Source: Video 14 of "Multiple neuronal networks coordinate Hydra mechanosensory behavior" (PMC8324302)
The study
The authors hold Hydra vulgaris in microfluidic chambers about 110 µm tall, image calcium in neurons or muscle cells, press on the body with a small valve, and cut away body regions to ask what each contributes to spontaneous and touch-evoked contractions.

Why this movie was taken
It shows an animal cut lengthwise, from the tip of the hypostome to the basal disk, to remove about half the tissue while keeping oral and aboral neuron types. Resected animals were imaged 6–12 h after cutting. No stimulus is given (label "No stim"). Endodermal epitheliomuscular cells express the calcium sensor GCaMP7b (green, brighter when calcium rises). The top panel is the wide-field image; the dashed blue square marks the whole-frame region measured. The blue trace below is the mean fluorescence of that region over the recording; the vertical gray bar appears to mark the current time. Playback is about 100×; no clock or scale bar is shown, and the exact duration is not stated.

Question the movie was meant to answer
What spontaneous calcium activity occurs in the endodermal epitheliomuscular cells of a bisected animal, when and where?

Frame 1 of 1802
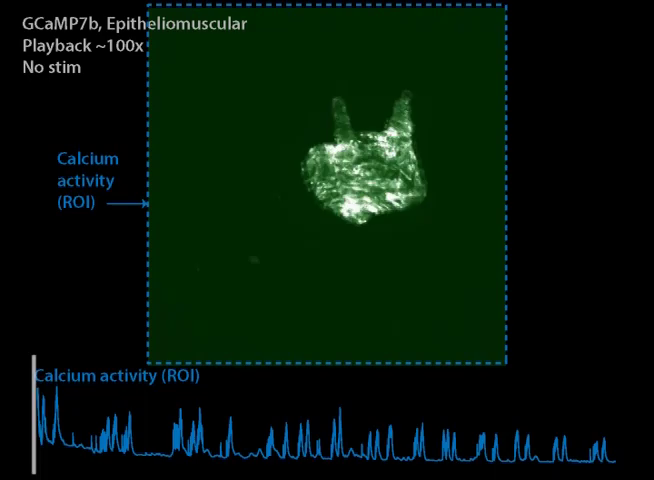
This is half a Hydra, cut lengthwise 6–12 h earlier so that it keeps both its head-end and foot-end nerve cells. A Hydra's body is a two-layered tube whose epithelial cells are also its muscle. From other work, ectodermal cells carry lengthwise fibres that shorten the body, while endodermal cells, the ones reporting calcium here, carry circular fibres. Gap junctions couple the cells within each layer, and in intact animals bursts of nerve-net firing drive calcium up across the epithelium as the body contracts. With no stimulus given, the experiment asks whether half the tissue and half the net can still generate that rhythm.

The animal is now contracted, probably within a contraction burst: the body is a squat sac, wider than long, bearing two short tentacles, and the whole-region trace begins near one of its highest peaks. GCaMP7b is bright through the body column, strongest near the tentacle bases and toward the aboral end, and dimmer in the tentacles. Crosswise streaks in the column fit the circular endodermal fibres. Part of the brightness may come from tissue bunched up by shortening rather than calcium. The trace, already drawn in full, shows repeated clusters of peaks, so the half-animal remains rhythmically active.

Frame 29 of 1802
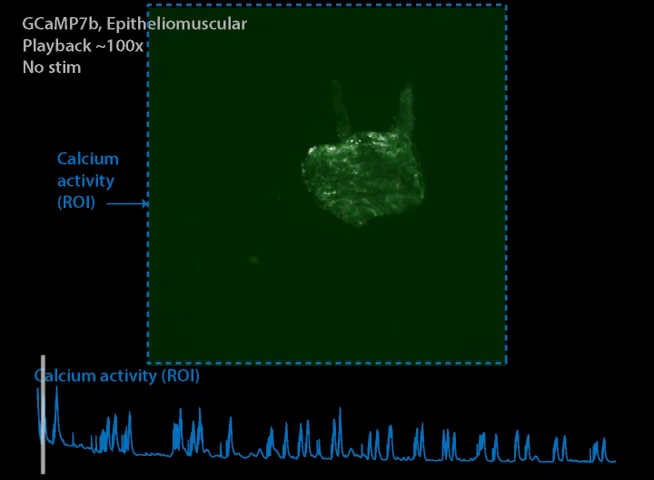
The endodermal cells fire one more pulse and then clear their calcium together as this activation ends. GCaMP7b dips soon after the start, rebounds across the foot end, column and tentacle bases in a second volley, then dims over the whole body column, at first quickly and then more slowly. The aboral end loses most of its strong signal, while small patches near the oral margin and one shoulder stay brighter. No travelling front is apparent, so the decline looks tissue-wide. Nerve-net drive has probably paused, letting pumps and exchangers restore resting calcium, though the sensor's own decay slows the readout.

The body outline hardly changes, so the earlier brightness in the column was mostly calcium rather than bunched tissue. The body also stays squat as calcium falls, showing that recovery of this layer does not by itself lengthen the animal at once. The two tentacles do extend and thin slightly, which may add to their dimming.

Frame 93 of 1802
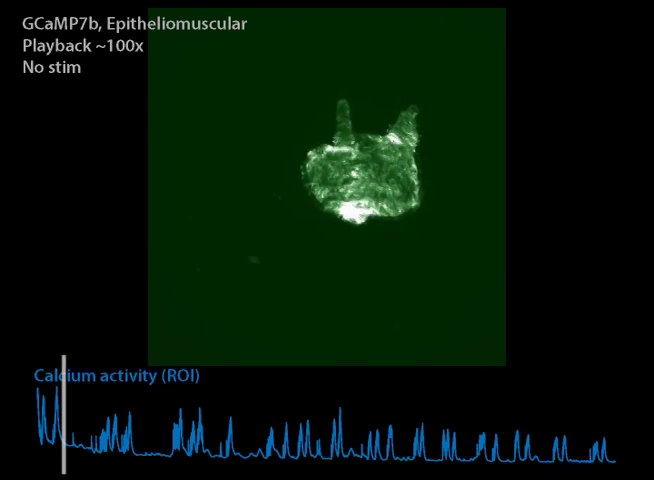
The half-animal lets one more weak body-wide pulse pass, finishes clearing calcium, then starts a new endodermal activation with no touch. GCaMP7b first rises briefly across the column and foot end, then falls to its lowest level. The new activation opens with a weak pulse, clearest at the aboral end but also raising the column. The signal dips and then climbs in steps: the aboral end becomes intensely bright as the tentacle bases and column light, and the column goes on brightening. This order suggests an aboral bias, perhaps from foot-end neurons or more excitable cells there, with gap junctions and the remaining nerve net recruiting the rest. In intact Hydra, foot neurons fire the first spike of a contraction burst while most body neurons are silent [PMC8144215]. Near-simultaneous drive with a stronger aboral response is also possible, because a fast conducted wave could pass unseen at this sampling.

The body narrows slightly while calcium is low, and the tentacles extend a little further. Both then reverse from about the time of the weak opening pulse, before the strong endodermal rise. Ectodermal lengthwise fibres, unlabelled here, probably pull the tentacles in. The body shortens only slightly, so bunching cannot explain the large signal increase.

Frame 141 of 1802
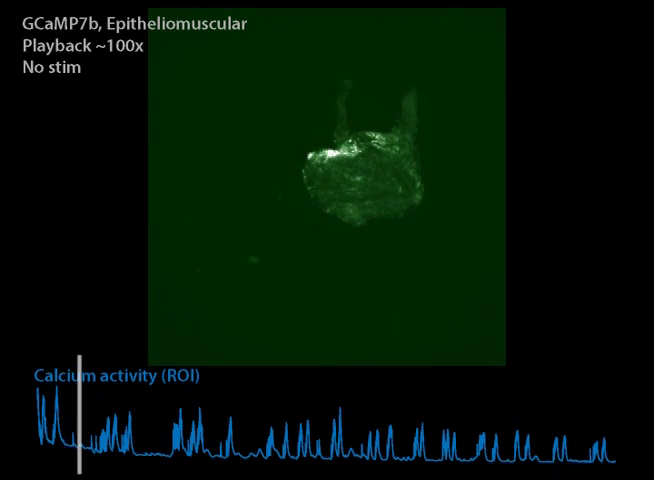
The endodermal cells let this activation lapse, but unevenly and with two interruptions: the foot end and column clear their calcium while a strip along the oral margin stays active or bright. GCaMP7b falls steeply at the aboral end, the brightest site at the peak, and more slowly across the column, without a travelling front. Twice the fall is broken by a smaller body-wide rise, the second much weaker than the first, so the nerve net probably tails off through a few weakening volleys rather than stopping at once. The shoulder beside one tentacle stays intense, and bright patches come to span more of the oral margin, toward the hypostome region, as the column dims.

This suggests that oral cells can hold or renew calcium locally without recruiting the whole layer, perhaps through separate oral nerve input. The same shoulder also lingered after the previous activation, so folded tissue, higher sensor expression or wound-edge calcium are possible too.

Both tentacles lengthen, thin and dim again, probably as their unlabelled ectodermal muscle relaxes. The body stays squat, so tentacle relaxation does not need column elongation.

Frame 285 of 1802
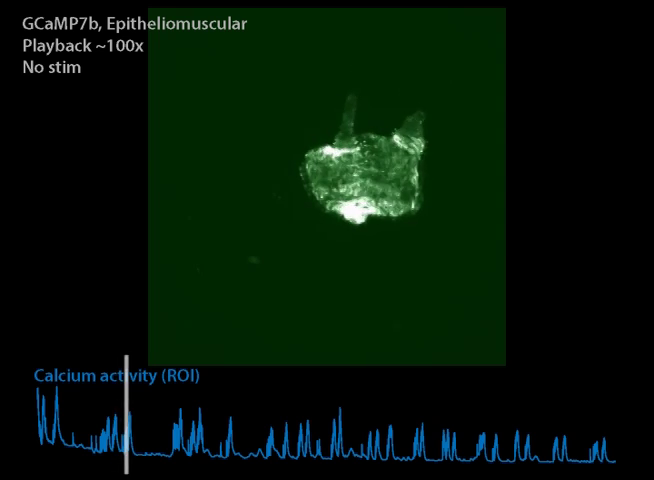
The half-animal rests, relaxes, then contracts again untouched through a series of endodermal pulses. As calcium clears from the column and foot end, the body modestly lengthens and narrows and the tentacles stretch. So the column can elongate, but only after a delay. The contraction opens with a weak pulse at the foot end and across the column while the body is still narrow. Two more brief pulses follow, the signal dipping between them, as the body widens to nearly squat. Only then does GCaMP7b climb strongly, again brightest aborally, with bright tentacle bases. Endodermal drive is therefore present from the start of the shortening, although most of the calcium comes after most of the shape change. Unlabelled ectodermal muscle, probably driven by the same volleys, likely does most of the shortening.

The repeated aboral dominance supports a foot-end drive or high excitability there, but column and foot rise too closely together to prove a travelling wave. One tentacle shortens before the other, suggesting partly separate control.

The oral margin fades slowly yet stays bright throughout the rest without recruiting the column, favouring lingering local calcium or fixed brightness over an initiating site. The time bar moves through the drawn trace faster than these events unfold, so the tissue itself is the better guide to timing.

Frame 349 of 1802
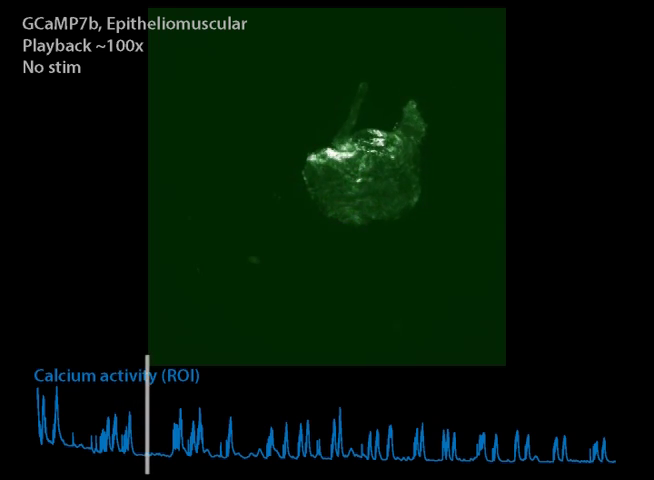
The half-animal completes its contraction and falls quiet, with the oral tissue again the exception. Endodermal calcium first climbs further across the column, foot end and tentacle bases, until the column is about as bright as the foot, while the already squat body barely shortens. The signal then dips, rebounds in one smaller pulse and drops quickly throughout the column; the foot end is briefly the brightest aboral remnant before it clears too, and no front is visible. Strong endodermal calcium arriving after most of the shortening may serve to hold the contraction rather than start it. Nerve-net drive has probably stopped after the last pulse.

Near the hypostome, a patch brightens as the column dims, then outlasts it, much as after an earlier activation. That recurrence makes fixed high sensor expression less likely there and favours delayed local calcium entry, perhaps from separate oral nerve input, although a shifting tissue fold remains possible. The shoulder patch simply persists, so fixed brightness is still possible there.

The longer tentacle shortens until the peak, then extends and thins during decay; the other stretches later. The body itself begins to lengthen and narrow by the end, once most of the column's calcium has gone.

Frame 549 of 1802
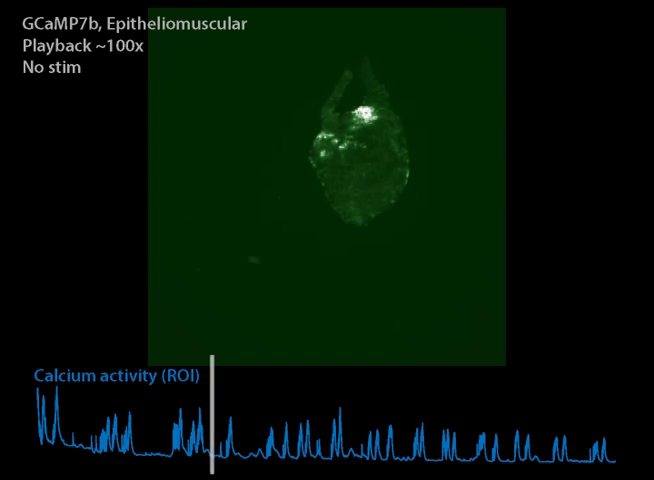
The half-animal rests and lengthens. Its column and foot end lose their last residual calcium and then stay low while the squat sac becomes a longer, narrower ovoid, mostly early in the interval. The foot end stays almost in place and tapers as the oral end moves away from it. Both tentacles stretch and dim, one of them after a brief retraction. With no rise in column GCaMP7b, this elongation probably reflects release of the unlabelled ectodermal lengthwise muscle more than strong circular contraction, though weak endodermal tone could go undetected.

The hypostome patch spreads out and weakens, then gathers into a compact, intense spot, while the shoulder patch breaks into fading points. This strengthens the case for local oral calcium renewal, perhaps from separate oral neurons, with no visible recruitment of the column; folding of the hypostome remains possible.

The body-wide signal shows no pulse during this whole rest, although the oral spot becomes as intense as tissue during a contraction, so oral activity at this strength is not enough to set one off.

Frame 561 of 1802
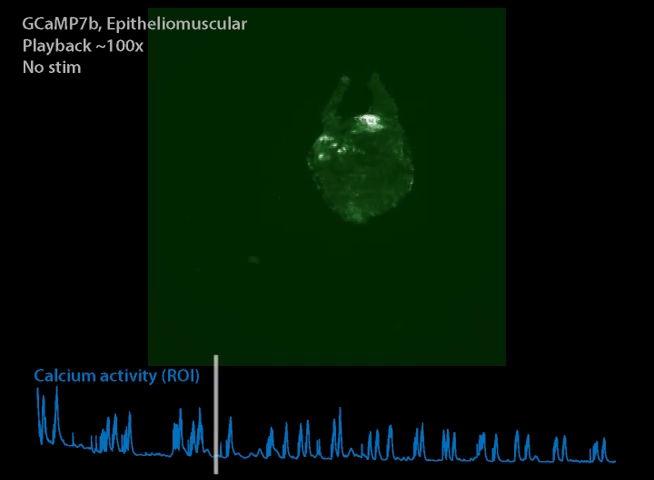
The resting half-animal fires a brief, weak endodermal pulse without touch, followed by a modest contraction. GCaMP7b jumps at the foot end, with a fainter rise across the column that brings out its crosswise streaks, then falls back while the foot end stays slightly brighter than at rest. This is the recurring aboral bias, now at low strength, fitting a short volley from the remaining nerve net with foot-end cells responding most; any aboral-to-oral wave would be too fast to follow here.

Most of the shortening comes after this calcium peak: the oral end draws toward the nearly stationary foot, the column widens, and one tentacle retracts more than the other. The last contraction also opened with a weak foot-and-column pulse before most of its shortening, so this order now repeats. Slow muscle mechanics or continued ectodermal activity could explain the delay.

The hypostome patch shows no matching surge; it only spreads and dims slightly as the body shortens, keeping it separate from the body-wide pulse.

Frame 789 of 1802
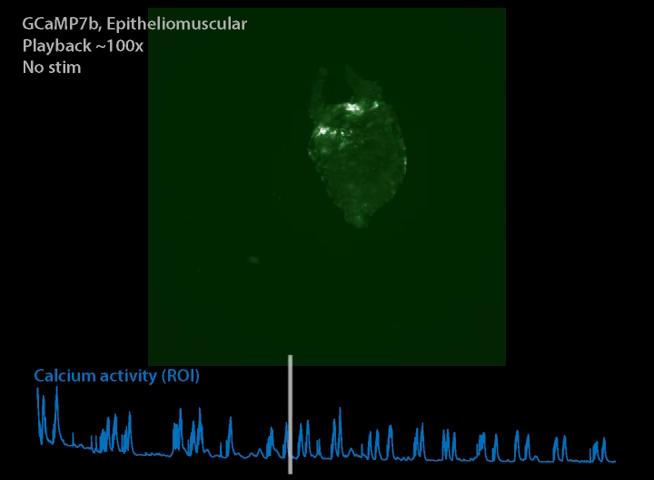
The half-animal finishes its small contraction, returns to rest and slowly lengthens, while its oral tissue keeps a calcium rhythm of its own. Endodermal cells of the foot end and column clear the last pulse early, yet the body goes on widening for a short time before it narrows and the foot tapers into a short stalk. Again, release of ectodermal muscle is the likely cause of elongation.

The hypostome patch fades and breaks up, returns intensely, nearly disappears, then brightens again, with no matching column signal. Repeated cycles without a body contraction favour local calcium renewal over slow clearance or fixed brightness, perhaps driven by oral neurons, though small mouth movements could still fold tissue in and out of view. The shoulder patch never goes out, so it may reflect wound or sensor level instead.

The tentacles also act separately. One shortens and brightens just after the body-wide pulse has faded, then relaxes; much later the other shortens, thickens and brightens while its neighbour stays faint. Neither event recruits the column. No body-wide pulse occurs in this interval, so the oral and tentacle activity runs during genuine rest of the column.

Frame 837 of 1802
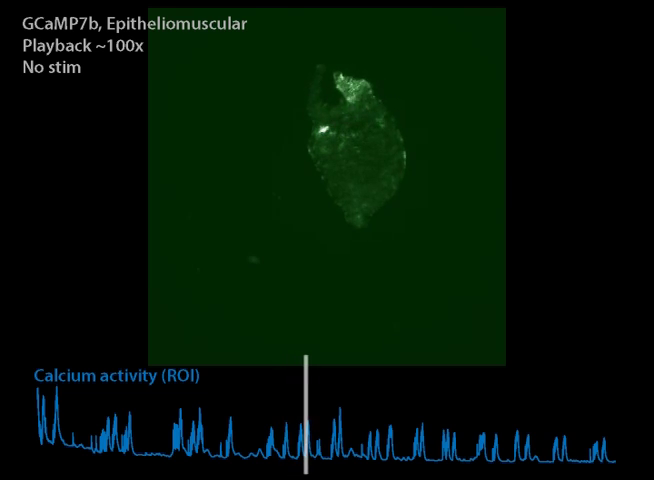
The endodermal cells of the half-animal shift their local activity from the mouth region into one tentacle, while the column and foot stay at rest. The hypostome patch breaks up and fades, and a spot lights briefly on the shoulder below the tentacle next to it. GCaMP7b then rises through that tentacle, including its broad base, as it shortens and thickens slightly. Bunched tissue may add brightness, but the large rise for a small change in shape suggests local calcium entry.

The other tentacle stays dim and extended, supporting separate tentacle control. Local nerve input could do this, with coupling at the tentacle base too weak to recruit the column. The mouth-to-tentacle order hints at spread or linked drive, although the oral tissue may also have turned or folded, carrying bright cells with it.

The opposite shoulder patch shrinks to one intense spot but never clears, still fitting wound or sensor level. The column keeps its elongated shape, so the tentacle event triggers no visible body contraction.

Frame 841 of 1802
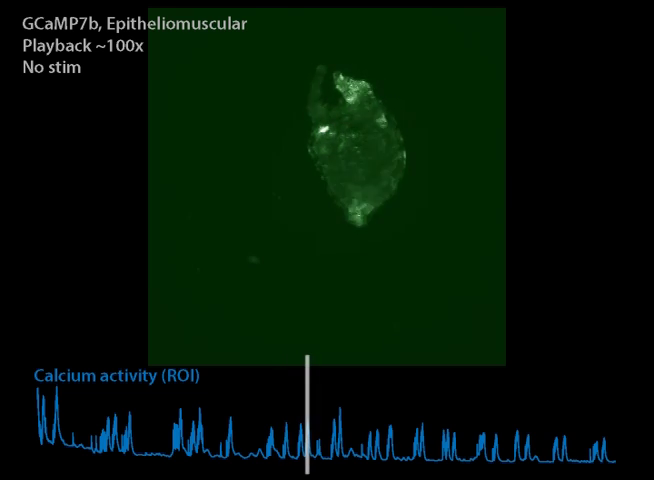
The half-animal fires another untouched endodermal pulse, again strongest at the foot end. GCaMP7b jumps most there, while the column and the previously dim tentacle rise only faintly. A compact patch also lights on the shoulder below the active tentacle, where a spot flashed earlier. All of these sites brighten in the same early step, so no aboral-to-oral wave can be read. The body outline is almost unchanged, so the rise is calcium rather than bunched tissue, and it comes before any clear shortening, as in the earlier weak pulse.

The remaining nerve net probably sent a volley reaching both ends, with foot-end cells again responding most. The active tentacle was already bright and barely changes. My last note treated its activity as separate from the column, but a body-wide pulse so soon after makes a linked prelude possible, though coincidence would look the same. The opposite shoulder's intense spot does not respond, further supporting fixed brightness or wound-related calcium there.

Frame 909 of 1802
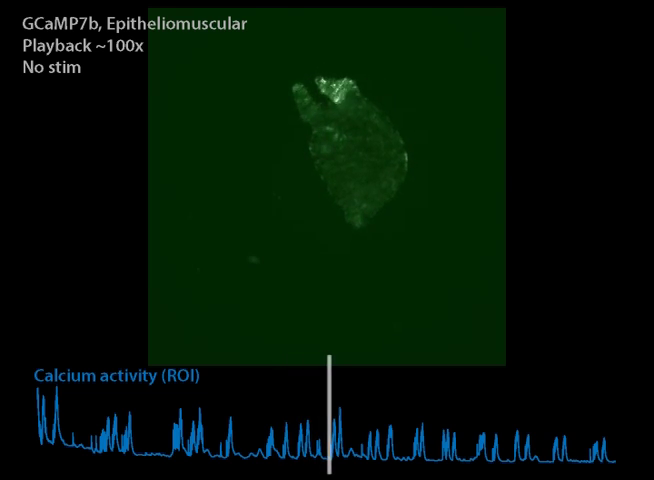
The half-animal follows its body-wide pulse with a small contraction, then activates its tentacles one after the other. Endodermal cells of the foot end and the previously active tentacle lose calcium rapidly at first, then settle to rest. The column widens by about 7% as that calcium falls, only slightly less than after the earlier weak pulse, then narrows again. A single weak volley thus seems enough to produce a small shortening, which trails the calcium peak.

Calcium then rises in the tentacle that had stayed dim as it shortens and thickens. Its neighbour follows with a stronger GCaMP7b rise and also shortens, while the column and foot stay faint. Bunching may add to the signal, but the change looks too large for shape alone. The order suggests local drive passing between the tentacles, perhaps through oral nerve circuits, though independent activations could also occur close together. This time no foot-end pulse accompanies the tentacle activity, weakening the linked-prelude idea.

The intense shoulder spot fades almost completely, so fixed sensor brightness now looks unlikely there; slow calcium clearance or tissue turning out of view fits better.

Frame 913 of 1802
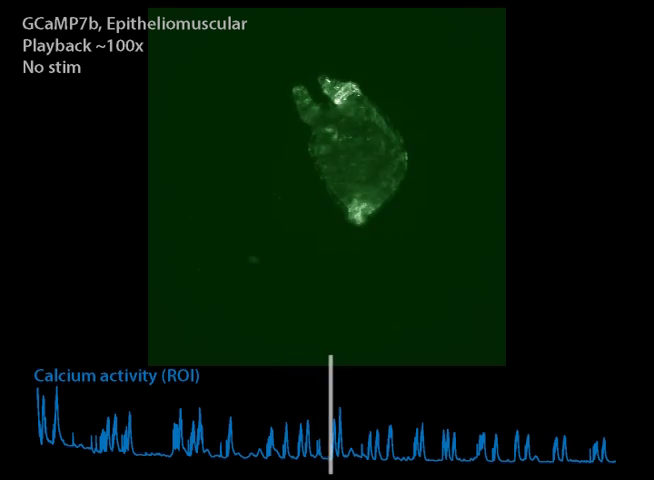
The half-animal fires another untouched endodermal pulse, again strongest at the foot end. GCaMP7b jumps there in one early step and then holds, while the column, its flank below the active tentacle and the dimmer tentacle rise only modestly. The foot draws in very slightly and the outline is otherwise kept, so calcium rather than bunching explains the jump and clearly precedes any substantial shortening. Sites at both ends brighten together, which fits a fast volley from the remaining nerve net with foot-end cells most responsive; it does not reveal where the volley began.

The active tentacle's signal becomes concentrated in its broad base while its outer part thins. Tentacle activity has now twice come shortly before a foot-led pulse, so my last note discounted a linked prelude too early: oral circuits may help trigger the body-wide volley, though two cases could be coincidence.

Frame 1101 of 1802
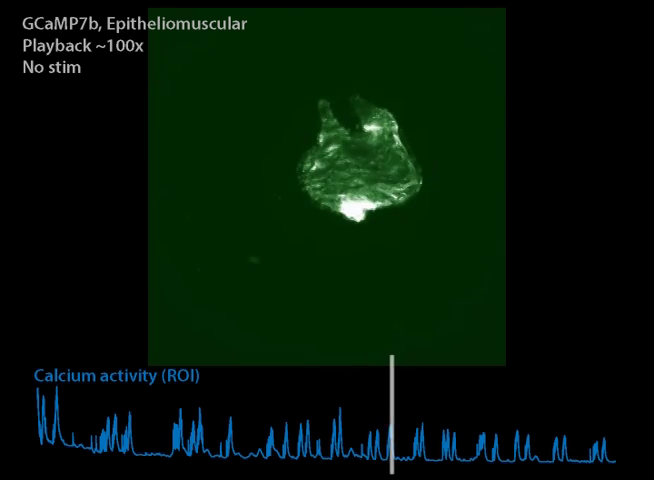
The half-animal rests briefly, then builds a contraction out of repeated foot-led endodermal pulses. The last pulse clears while the column widens a little, after which the body becomes longer, narrower and bent, with one tentacle stretched thin and the other still short and moderately bright. A strong pulse at the foot end, with a weaker rise across the column, then comes while the body is still long. More pulses follow, each dimming before the next, and the body shortens and widens over the first several, as if the pulses add up; it relaxes slightly, then the last ones in the interval are the strongest. The foot end is then intensely bright, with crosswise streaks across the column, bright tentacle bases and shortened tentacles. The body is already nearly squat by then, so bunching cannot explain that surge. Calcium again comes before most of the shortening. The remaining nerve net probably drives both layers together, with unlabelled ectodermal muscle likely doing most of the shortening and the column's endoderm joining more strongly as the volleys repeat.

Late in the build-up, small patches brighten on one flank and stay lit between pulses, suggesting local calcium entry without body-wide recruitment. The short tentacle stayed moderately bright through the rest without a pulse, so my suggestion that tentacle activity triggers foot-led pulses is weakened.

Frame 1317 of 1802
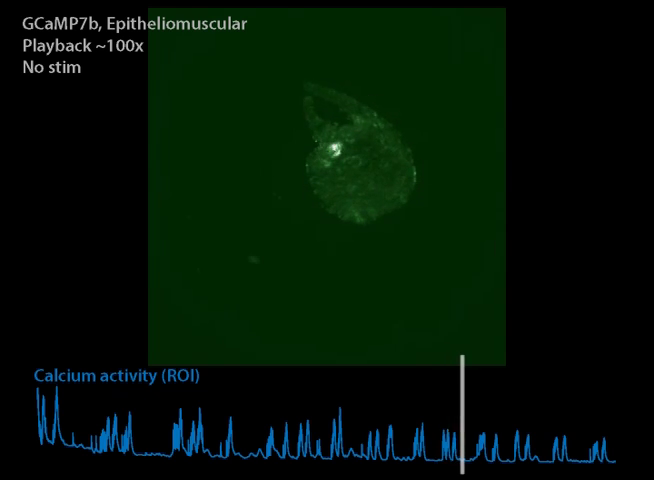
The half-animal ends one pulse train, lengthens, then fires a second complete train without touch before relaxing with a small group of oral-side cells still active. Two more strong pulses close the first train; its calcium clears, the body narrows and one tentacle stretches. The next train opens with a modest rise at the foot end, column and one tentacle base while the body is still narrow, with an oral-margin patch already intense. Two stronger pulses follow as the body widens, then four strong ones in quick, even succession, brightest at the foot end and tentacle bases, with the body squat and tentacles short. Endodermal calcium thus comes before most of the shortening, as in the last train, and the closely spaced pulses probably hold the contraction.

The column and foot then dim, one tentacle brightening briefly as they do, and the body rounds up and the tentacles extend. A compact spot near one tentacle base intensifies while the column keeps dimming, fitting local calcium renewal, perhaps through oral nerve input, although folding tissue could contribute. The oral patch preceded this train but also appears during rest, so it does not reliably trigger contraction.

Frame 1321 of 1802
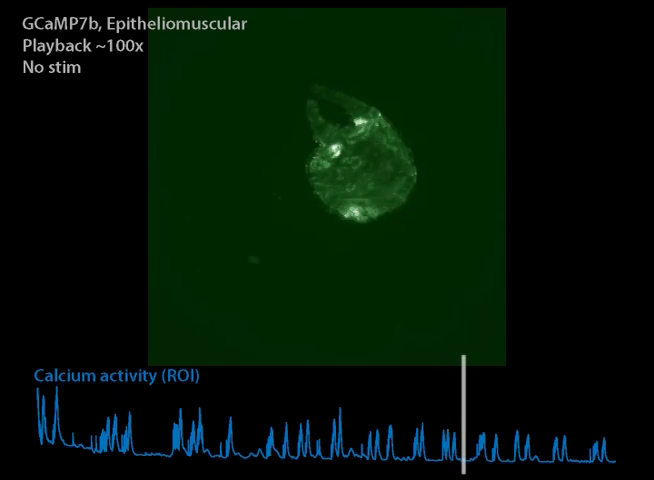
The half-animal ends its rest with another untouched body-wide pulse, and its endodermal cells respond together at both ends. In one early step GCaMP7b jumps at the foot end and in a compact patch at the inner base of the longer tentacle, with a weaker rise across the column that brings out its crosswise streaks; all then hold. The remaining nerve net probably sent a fast volley, with foot-end and tentacle-base cells most responsive, but these samples cannot show where it began.

Both tentacles draw in slightly in that same step, probably through unlabelled ectodermal muscle, while the body outline barely changes. Bunching therefore cannot explain the rise, and calcium again precedes any clear body shortening.

The intense spot near the other tentacle base was lit beforehand and shows no added surge, though it may be too bright to reveal one. It again comes before a pulse, which could be coincidence given how often it lights during rest.

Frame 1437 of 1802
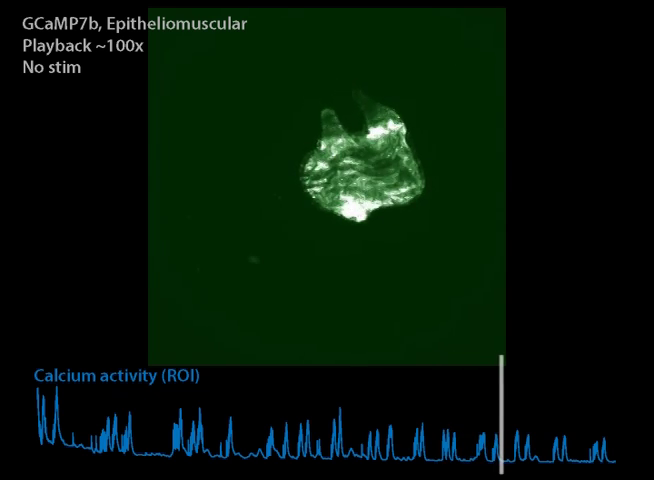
The half-animal builds toward a full contraction through separate endodermal pulses, then its cells fire strongly together. The previous pulse clears at both ends. Four more moderate pulses follow, each strongest at the foot end and at one tentacle base, with a weaker column rise, and each falling back before the next. Over this series the body widens, one tentacle shortens and curls, and the foot tip stands out as a small knob; during the longest gap between pulses the body partly relaxes. GCaMP7b then climbs from the last of these pulses to a surge at the foot end, tentacle bases and crosswise column bands. Most of the widening precedes this surge, so bunching cannot explain it, but it comes with and after the smaller pulses. Volleys from the nerve net probably drive both layers from the start, unlabelled ectodermal muscle likely doing most of the shortening while the column's endodermal response grows, perhaps by summation.

The inner-base spot beside the curling tentacle relights and persists while the column stays dim, suggesting local calcium renewal, although tentacle bending could expose bright tissue. The spot near the other tentacle faded along with the last pulse, so my view of it as independent is less secure.

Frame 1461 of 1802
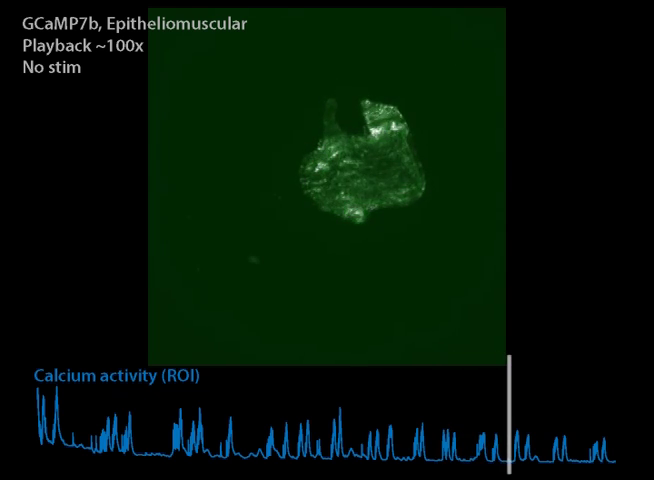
The half-animal fires its endodermal cells a second time before the first surge has fully cleared, then lets calcium fall. GCaMP7b dims across the foot end and column, jumps back almost to its earlier strength in one step, again strongest at the foot end, then declines without a visible front. The remaining nerve net probably sent two volleys within one burst. The already squat body shortens no further, so the repeat may hold the contraction rather than deepen it.

The two tentacles then part ways. One lengthens, thins and dims as the column clears, while its neighbour becomes short and blunt and its outer part keeps brightening, even as its base fades. Bunching or folding probably adds to this signal, but local calcium entry through separate tentacle drive is also likely. This tentacle activity grows during and after the body-wide pulses, further weakening the idea that it triggers them.

